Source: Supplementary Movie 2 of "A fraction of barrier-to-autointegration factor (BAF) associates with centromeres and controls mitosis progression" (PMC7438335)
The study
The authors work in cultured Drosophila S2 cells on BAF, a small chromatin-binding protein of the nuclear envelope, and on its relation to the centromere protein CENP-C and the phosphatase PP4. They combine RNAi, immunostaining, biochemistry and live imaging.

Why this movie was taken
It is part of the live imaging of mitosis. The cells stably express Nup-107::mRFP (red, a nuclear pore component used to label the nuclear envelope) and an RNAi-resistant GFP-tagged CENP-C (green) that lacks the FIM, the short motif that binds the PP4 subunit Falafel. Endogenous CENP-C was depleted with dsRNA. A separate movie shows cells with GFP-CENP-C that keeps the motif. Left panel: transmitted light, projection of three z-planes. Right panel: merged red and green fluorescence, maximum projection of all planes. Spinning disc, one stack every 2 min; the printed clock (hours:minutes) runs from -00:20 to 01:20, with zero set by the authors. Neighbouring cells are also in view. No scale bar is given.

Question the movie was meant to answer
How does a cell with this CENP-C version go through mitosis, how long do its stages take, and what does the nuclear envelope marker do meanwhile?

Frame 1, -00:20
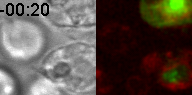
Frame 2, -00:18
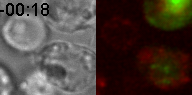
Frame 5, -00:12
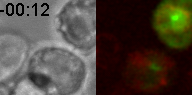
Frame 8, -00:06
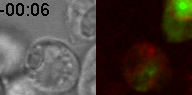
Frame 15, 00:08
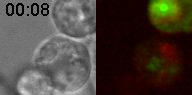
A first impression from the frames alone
A cytoplasmic Nup-107 pool survives all of mitosis and seems to be inherited. Seen: a compact Nup-107 patch lies outside the nuclear rim at -00:20, stays one-sided over the granular cytoplasm after the rim is lost, stretches between the CENP-C sets at 01:04, and is distinct again beside the lower daughter's rim at 01:20. Known: Drosophila cells can store pore subunits in ER sheets (annulate lamellae), and pores normally disassemble at mitotic entry. Inference: this may be stored or misassembled pore membrane that resists mitotic disassembly. The motif-containing control disperses its Nup-107 more evenly, so the persistence could depend on CENP-C-bound PP4, on Nup-107 expression, or on this one cell.

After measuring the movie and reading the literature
A red pore-marker patch outlasts cell division
In one fly cell out of four filmed dividing, a patch of the nuclear-pore marker already lay outside the nucleus before division, stayed throughout and appeared mostly in one daughter; what the patch is made of was not tested, and it may only be stored fluorescent protein.

The tests that would identify this patch cannot be run here: there is no ER, lysosome, second nucleoporin or mRFP-only label. What follows concerns one cell of four filmed in mitosis, and one of the three whose CENP-C lacks the motif.

Before division this cell has two separate bodies of Nup-107::mRFP: a bright nuclear rim and, beside it, a compact cytoplasmic patch. The rim breaks up over about 16 minutes. The patch does not. Its background-corrected brightness is 55.7 at -00:20 and 54-64 in frames 10-28, apart from 47.9 in frame 21, while the rest of the cell is near 20. It beats any similar-sized spot elsewhere in the cell in 23 of 25 frames between 00:00 and 00:48. It is not saturation, bleed-through or repeated frames. Tracking is weak in frames 5-7, where the tracker slid off, and at frames 33 and 44, where it jumped and the patch was dim.

At division the lower side holds 1.5-5.7 times the red of the upper in frames 43-48, falling to 1.3 by frame 51. That comparison includes new rims and loses some upper signal to the mask over a bright neighbour, so uneven inheritance is likely but less secure than persistence. A lobe still lies beside the lower rim at the end.

The paper cites this movie as persistent Nup-107 suggesting incomplete envelope disassembly. Its Fig. 6a is this cell and shows the patch outside the rim beforehand, unmarked. For this cell that weakens the authors' reading. It does not exclude it, because rim material may later join the patch. It says nothing about the Lamin B data or other cells.

A role for CENP-C and PP4 is not supported: the two other motif-lacking cells have diffuse red (maximum/median 1.40 and 1.70, against 2.72 here and 1.62 in the one control). They begin after the rim is gone, so they cannot show whether a patch came first.

Annulate lamellae are possible, but their pores disassemble at mitosis in fly embryos, and electron microscopy saw none in ER stacks beside S2 metaphase and anaphase spindles. A store of copper-induced or degraded marker in granular organelles is the more ordinary account. Against it, the patch lies on bright granules in only 11 of 23 frames and on darker cytoplasm in 9, and equally induced cells lack it.

A decisive test: lysosome and ER markers plus an endogenous nucleoporin, with and without copper.

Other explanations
1) Annulate lamellae or other pore-bearing ER resisting disassembly (about 15%). For: extranuclear Nup107; ring-like look. Against: such pores disassemble at mitosis in fly embryos; EM saw none in ER stacks beside S2 metaphase/anaphase spindles, although ectopic pores occur in ER near the envelope in prometaphase.
2) Incomplete nuclear envelope disassembly, the authors' reading (about 15%). For: the rim vanishes slowly (frames 1-9) and the patch/rest ratio rises from about 1.9 to 2.4-3.2, so rim material may join it. Against: at frame 1 the patch is already there beside a whole rim at about its later brightness.
3) ER/membrane arranged by the spindle (about 10%). For: red stretches between the centromere sets late. Against: it predates the spindle and is one-sided.
4) Overlying neighbour or engulfed body in the projection (about 5%). For: neighbour rims cross the field. Against: it moves with the cell and stretches as the cell divides.
5) Something else (about 5%).
Separate claim, dependence on CENP-C-bound PP4: counts speak against it. Only 1 of 3 motif-lacking mitotic cells has the patch. Max/median medians: 2.72 here (2.26-3.05), control 1.62 (1.37-2.05), S3 1.40, S4 1.70; S4 with neighbour excluded 1.3-1.9. One control cell cannot settle it.

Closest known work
Nearest: PMC7438335 (source, opened), same cell and persistence, read as incomplete envelope disassembly. Left as new: only that the patch was outside a whole rim beforehand, and that late red is uneven between daughters, in one cell.
PMC4967450 (opened): Nup107-labelled annulate lamellae in fly embryos feed the envelope; they disassemble in mitosis, so persistence differs.
PMC6003134 (opened): EM of S2 mitosis; ectopic pores in prometaphase ER, none in metaphase/anaphase stacks.
PMC5004606 (opened): Nup107 on the spindle envelope in fly male meiosis; surrounds the spindle rather than a lateral patch.
PMC13180977 (opened, passages): annulate lamellae in mammalian cells join the envelope in G1; no persistent mitotic patch in passages read.
PMC8716781 (abstract opening only): cytoplasmic nucleoporin granules in mammalian cells.

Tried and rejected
GFP bleed-through, saturation, repeated frames: rejected. Same metric on S1, S3, S4: no matching patch; S4's single maximum of 3.0 came with a bright neighbour in view, and with a tighter cell mask frames 4-16 give 1.3-1.9. Dependence on the motif: not supported. Transfer of patch into the new rim: not measurable, as they merge from frame 48. Consistent overlap with granules: failed, 11 of 23 frames. Display scaling is unknown, so ratios within cells were compared; even these could be affected by non-linear scaling.

